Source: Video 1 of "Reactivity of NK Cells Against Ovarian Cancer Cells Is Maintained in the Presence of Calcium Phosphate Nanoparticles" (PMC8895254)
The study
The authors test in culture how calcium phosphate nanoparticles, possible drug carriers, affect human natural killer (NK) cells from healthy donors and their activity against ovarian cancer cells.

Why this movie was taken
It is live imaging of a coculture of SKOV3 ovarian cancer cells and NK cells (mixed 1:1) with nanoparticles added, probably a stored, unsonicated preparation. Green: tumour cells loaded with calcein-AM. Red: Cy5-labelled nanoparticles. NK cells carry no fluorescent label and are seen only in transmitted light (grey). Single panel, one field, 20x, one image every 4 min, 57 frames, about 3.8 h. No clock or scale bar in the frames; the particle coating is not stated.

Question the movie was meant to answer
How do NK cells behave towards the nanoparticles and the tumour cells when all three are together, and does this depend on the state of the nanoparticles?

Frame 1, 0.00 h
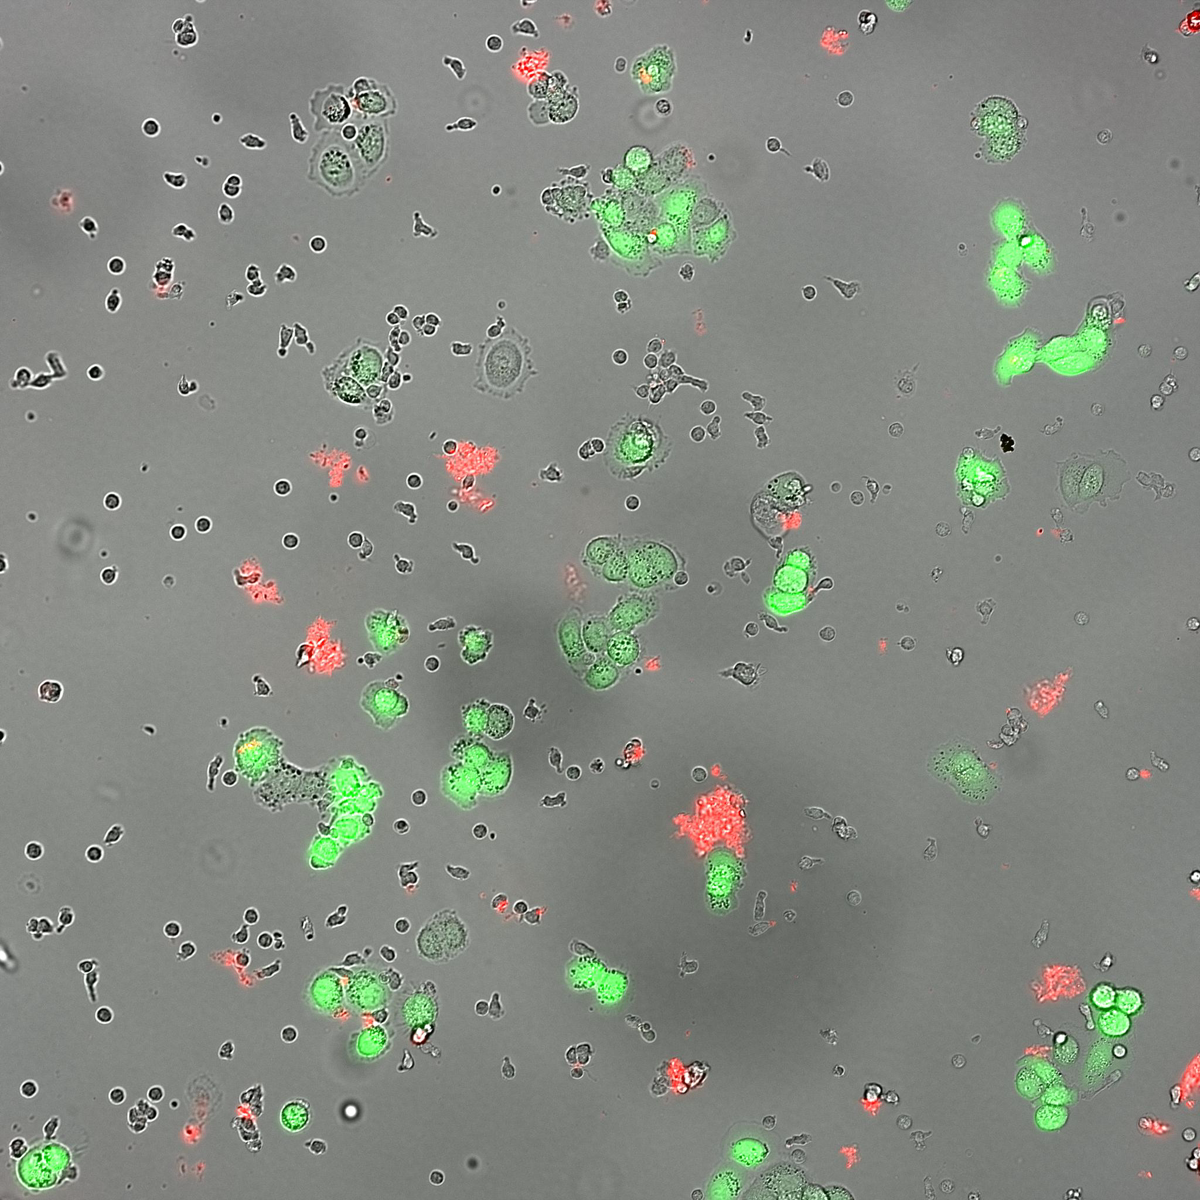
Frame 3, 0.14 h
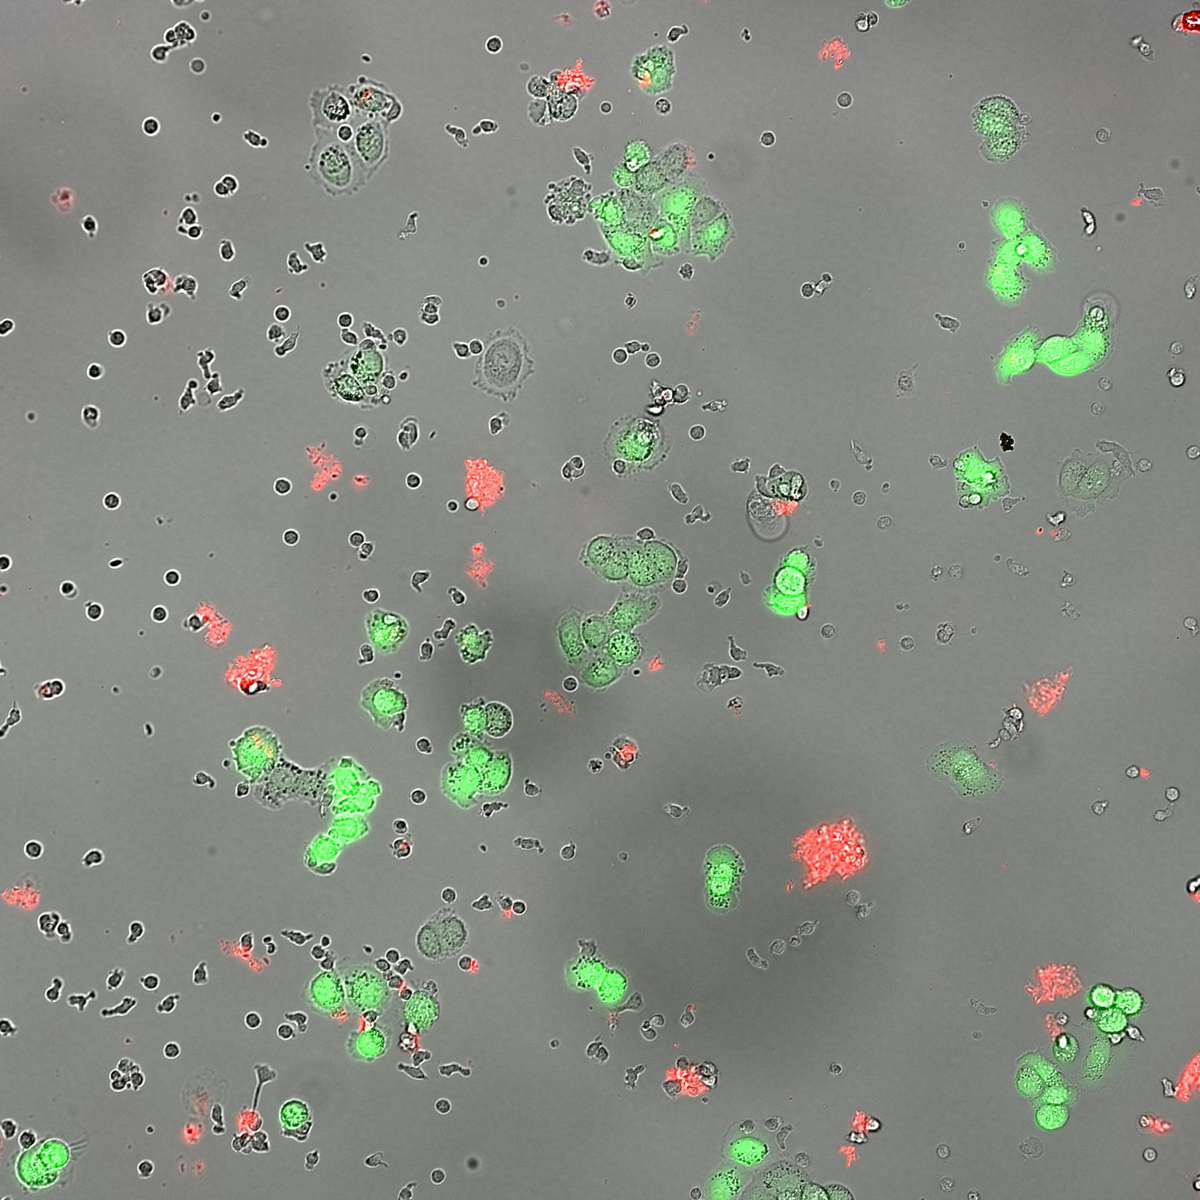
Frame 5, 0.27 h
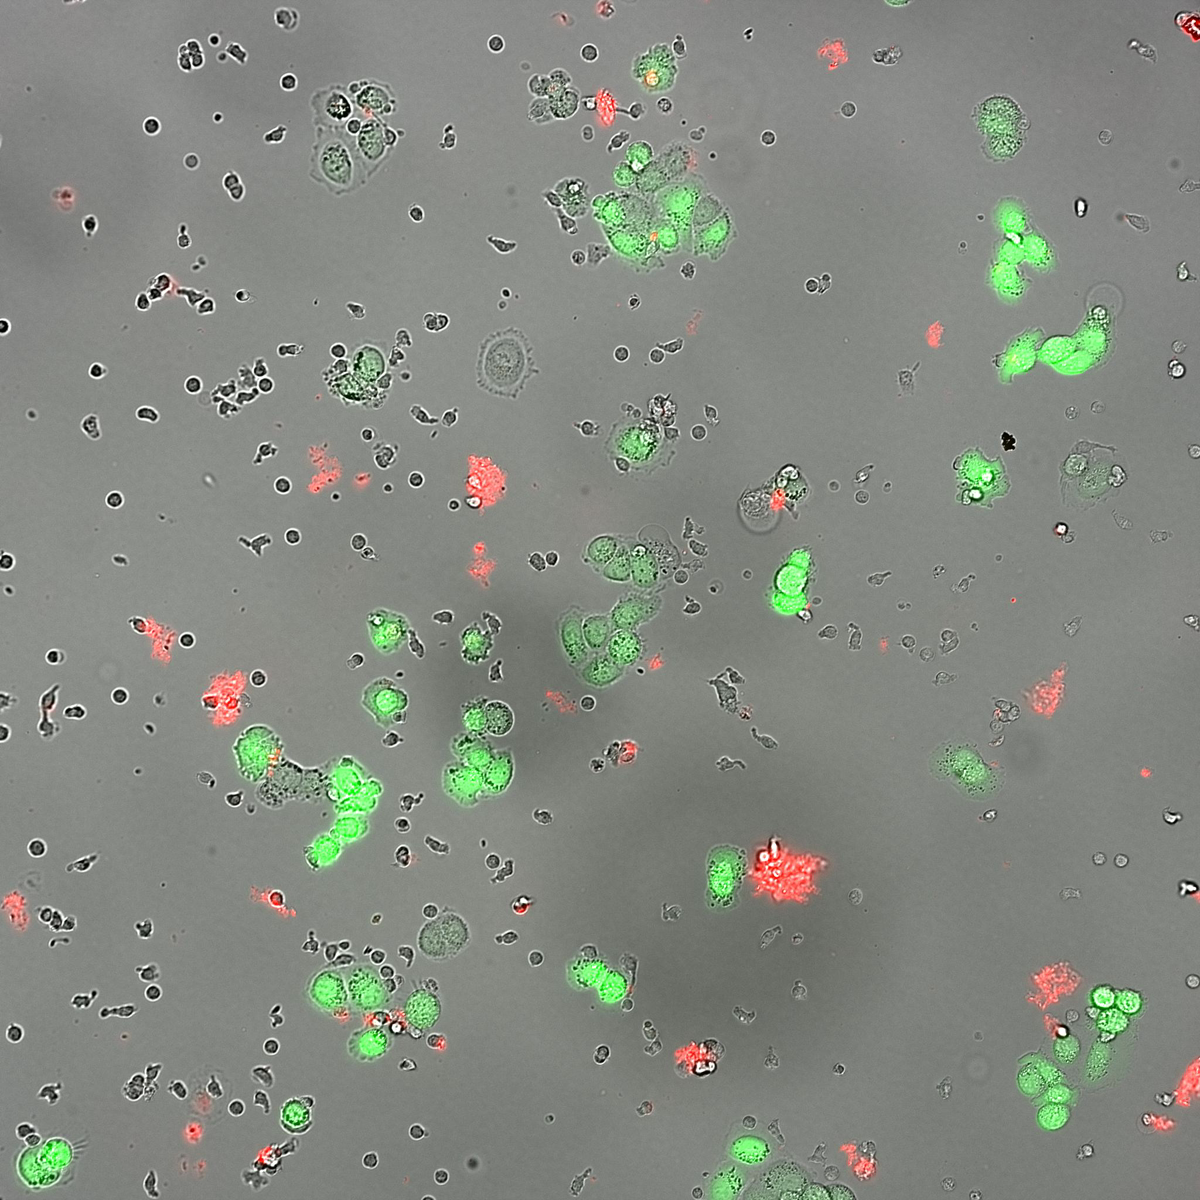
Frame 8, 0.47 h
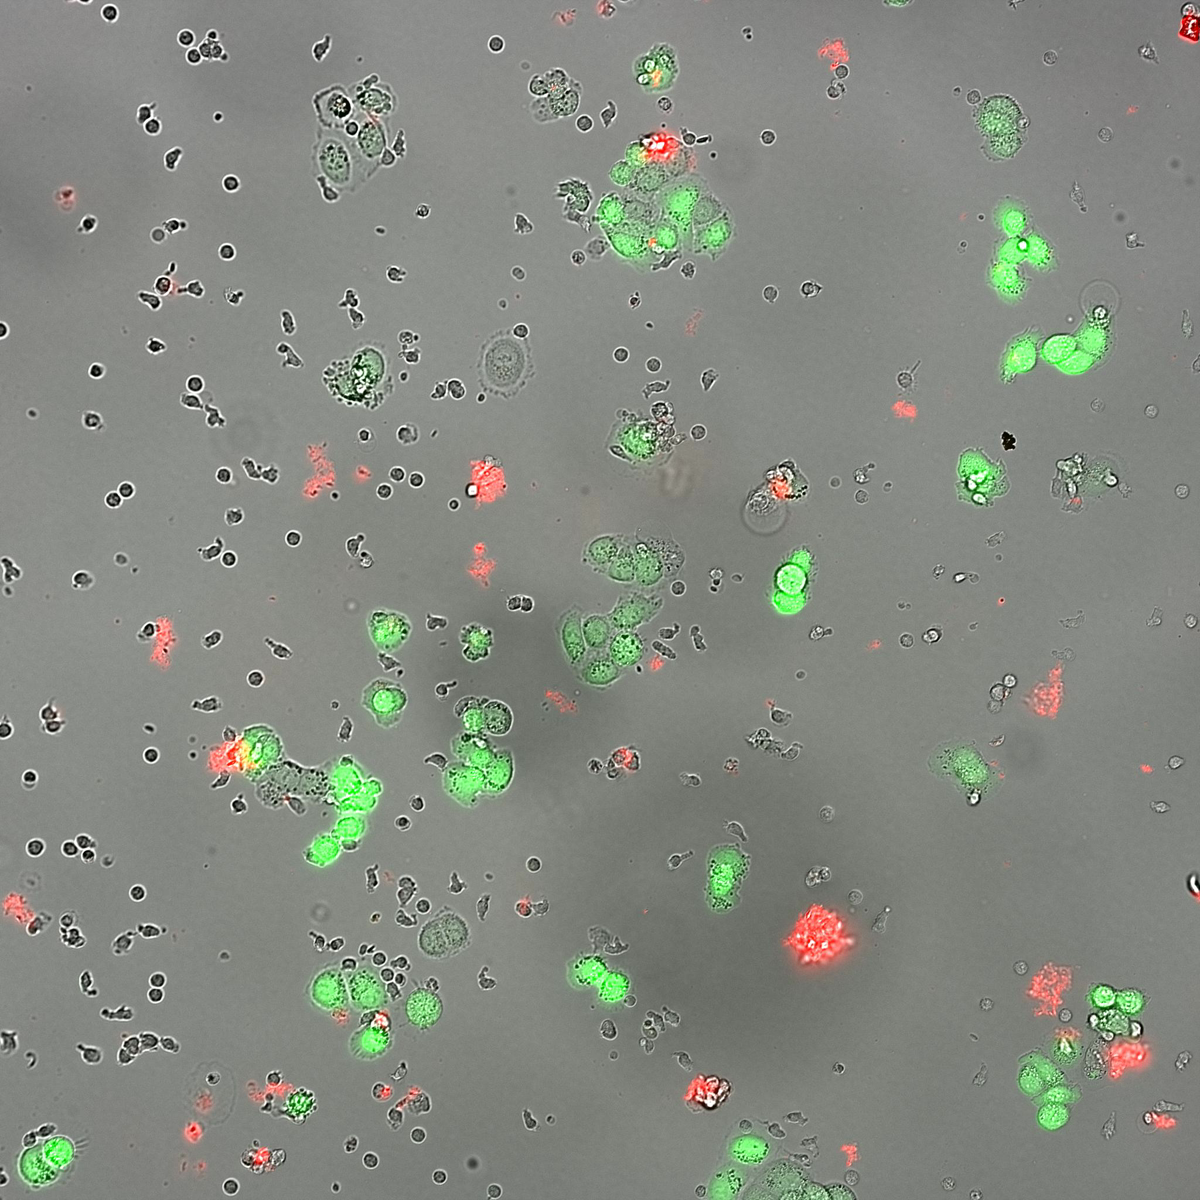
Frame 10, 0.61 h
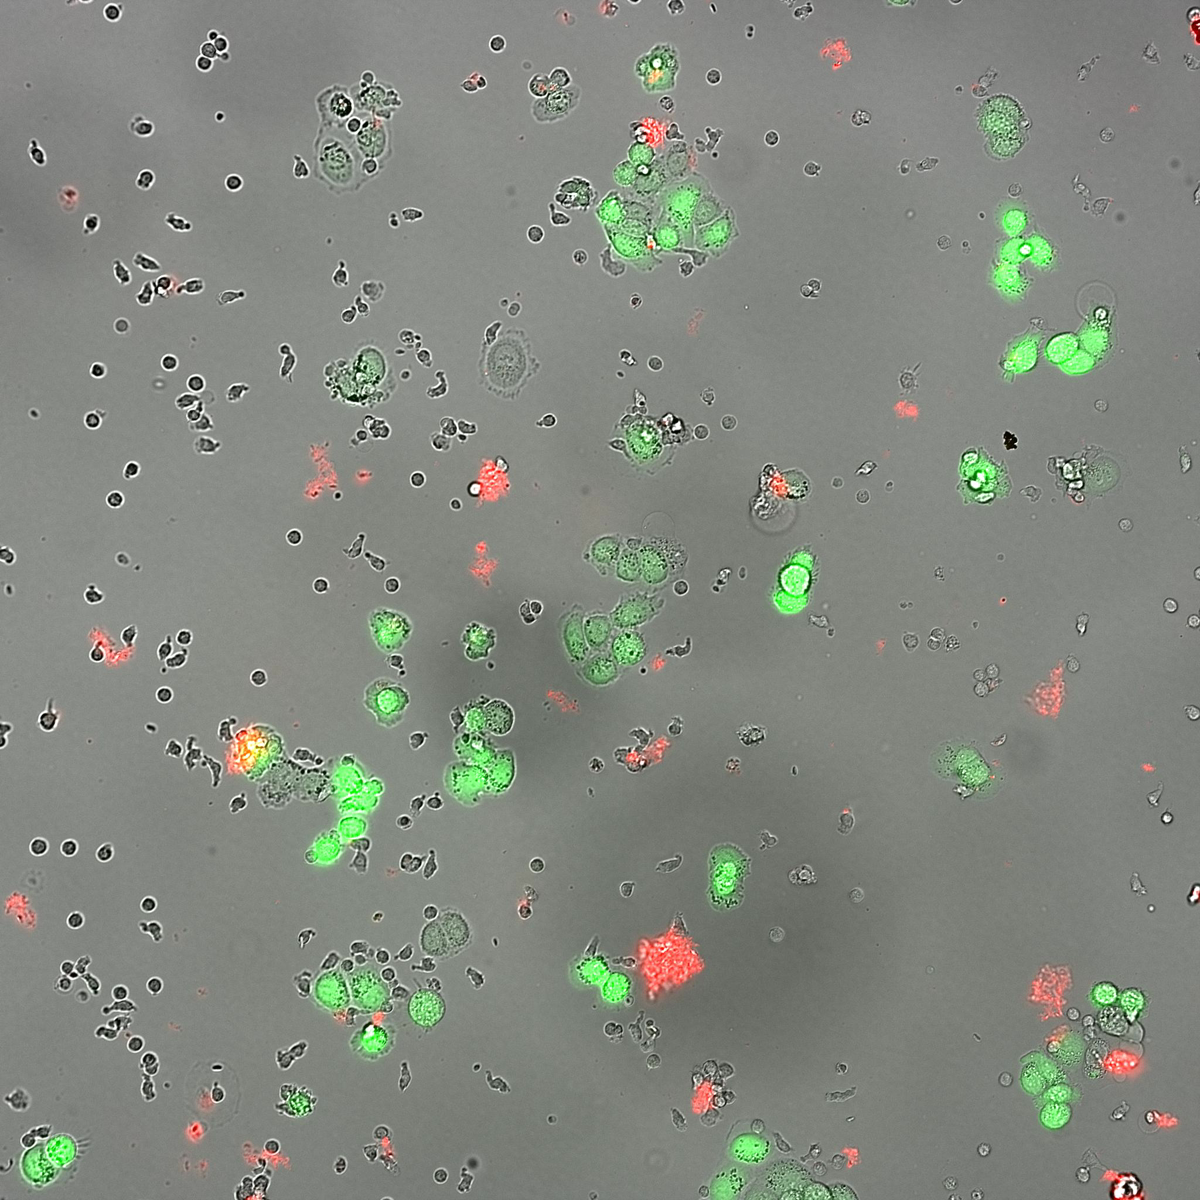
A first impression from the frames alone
The aggregate makes its fastest jumps with few visible NK cells and slows once many are attached: NK cells may brake it. Most very long steps (0.00-0.07, 0.54-0.61 and 0.95-1.15 h, the last an out-and-back excursion) occur with only one to a few NK cells visible on it. After many NK cells pack on (from about 1.3 h) it mostly creeps or swings. If NK cells were the only motor, more cells would be expected to maintain or increase motion, unless they oppose each other. An alternative not developed in the notes is that a loosely resting aggregate is moved by local flow or released tension, and NK cells then anchor it. A later six-width jump at 3.12-3.19 h, and fast NK-laden clumps elsewhere, show the relation is not strict.

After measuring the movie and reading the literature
Immune cells may haul particle clumps; braking unproven
In one movie the largest nanoparticle clump made 4 of its 5 longest jumps before a crowd of natural killer cells built up on it, but the other clumps do not support braking: all 6 clumps with the least cell signal stayed nearly still and 7 of the 10 with the most moved steadily.

Cause cannot be tested here: there is no well without natural killer (NK) cells, no flow tracer and no labelled NK count. A search for still clumps that start moving as NK signal rises gave only four events, at least some of them likely tracking errors.

What is seen concerns one large clump in one movie. Four of its five longest steps (99-142 pixels in 4 minutes) come before frame 20, when a crowd of NK cells appears on it. Stage drift is at most 2.6 pixels. Steps of 60 pixels or more make up 6 of 19 early and 3 of 37 late (p 0.049, cut-off chosen afterwards), and step length falls modestly as NK signal rises (rho about -0.3). Against this, median steps do not differ clearly (36.5 and 25 pixels, p 0.084), the relation vanishes after frame 20 (rho -0.07), and near-still steps are no commoner when crowded (5 of 19 early, 6 of 37 late). Focus also varies with step length, and the signal is not a cell count.

Braking finds no support in the other clumps. Median step exceeds 5 pixels in 0 of 6 tracks with the least NK signal, 1 of 10, 4 of 7, and 7 of 10 with the most. Within 11 moving clumps, signal does not predict step length (mean rho -0.05). In 11 of 12 clumps with enough long steps, NK signal lies toward the direction of travel, one of these barely (p 0.012), though only weakly on the largest clump.

The best account, at about 65%, is that attached NK cells haul loose clumps, with pace set by how they are arranged and by what the clump touches. Pulling is inferred. Still clumps may be flat and stuck, and raised ones give more signal. Three of the ten highest-signal clumps stayed still. The longest step, about 19 micrometres per minute, is fast for crawling, so rolling or local flow may contribute, although other clumps mostly stayed put. Two slow spells coincide with tumour contact, one with few NK cells and one with many.

The source paper describes aggregates as artificial targets and shows this clump in Figure 1B, but reports no movement; the other figures opened show uptake, viability and flow cytometry. Human NK cells dragging target cells was mentioned in PMC3945532, and amoebae carrying particles is shown in PMC6364505. This is a modest new case of known hauling. The dispersed-particle movie has no comparable clump.

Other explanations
Time, focus and one abrupt crowding event confounded in a single clump (no causal effect of NK number): about 60% as the account of the negative correlation. For: no relation after frame 20, halo correlation. Against: correlation is robust to threshold.
NK cells brake the clump in proportion to number: about 10%. For: 4 of 5 longest jumps early. Against: rho -0.07 after frame 20, within-mover mean -0.05, low-signal clumps still 6 of 6.
Opposed pulls on this clump during frames 20-30: about 20%. For: the crowd at the tumour cell, median step 14.6 px. Against: the same spell is tumour contact, and it contains a 68 px step.
Tumour contact holds the clump: about 45% as contributor. For: slow frames 11-14 with few NK cells and 20-30 with many. Against: not tested by an independent contact score.
Flow or rolling of a loose clump: about 20% for part of the biggest jumps. For: 19 um/min is fast. Against: other clumps mostly stay and movers disagree in direction, though stuck objects trace flow poorly.

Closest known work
PMC3945532 (passages read), nearest: activated human NK cells occasionally dragged target cells after conjugation (data not shown), and some moved at considerable speed while conjugated. Same: human NK cells towing a target. Differs: live targets in microwells, no particle clump, no load relation in the passages read.
PMC6364505 (passages read): Dictyostelium carry microparticles; untouched particles stay still; carried beads about 4 vs 5.5 um/min for free cells; groups move large objects. Same: cell-driven cargo, still untouched cargo, group transport. Differs: amoebae, manufactured cargo.
PMC8895254 (source, passages read): aggregates as artificial targets; no motion.
Left as new: only that, in one movie, particle clumps move with NK cells on them, moving more when more NK signal is on them.

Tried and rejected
Braking as a field-wide rule: sign reverses between clumps, about zero within movers. Stage drift: rejected. Focus halo: rho 0.28, p 0.038, remains a confounder. Circular shift: 0 of 47 as extreme, but one slow trend makes shifts dependent, so little weight. Leading side on the largest clump alone: inconclusive; across 12 clumps positive. Onset test: 4 events, inconclusive. Free NK speed: unusable, matches ran to the 110 px search limit. Pooled 817-step correlation is not independent and is replaced by track counts. Ten searches found nothing closer; only open titles and abstracts are covered.

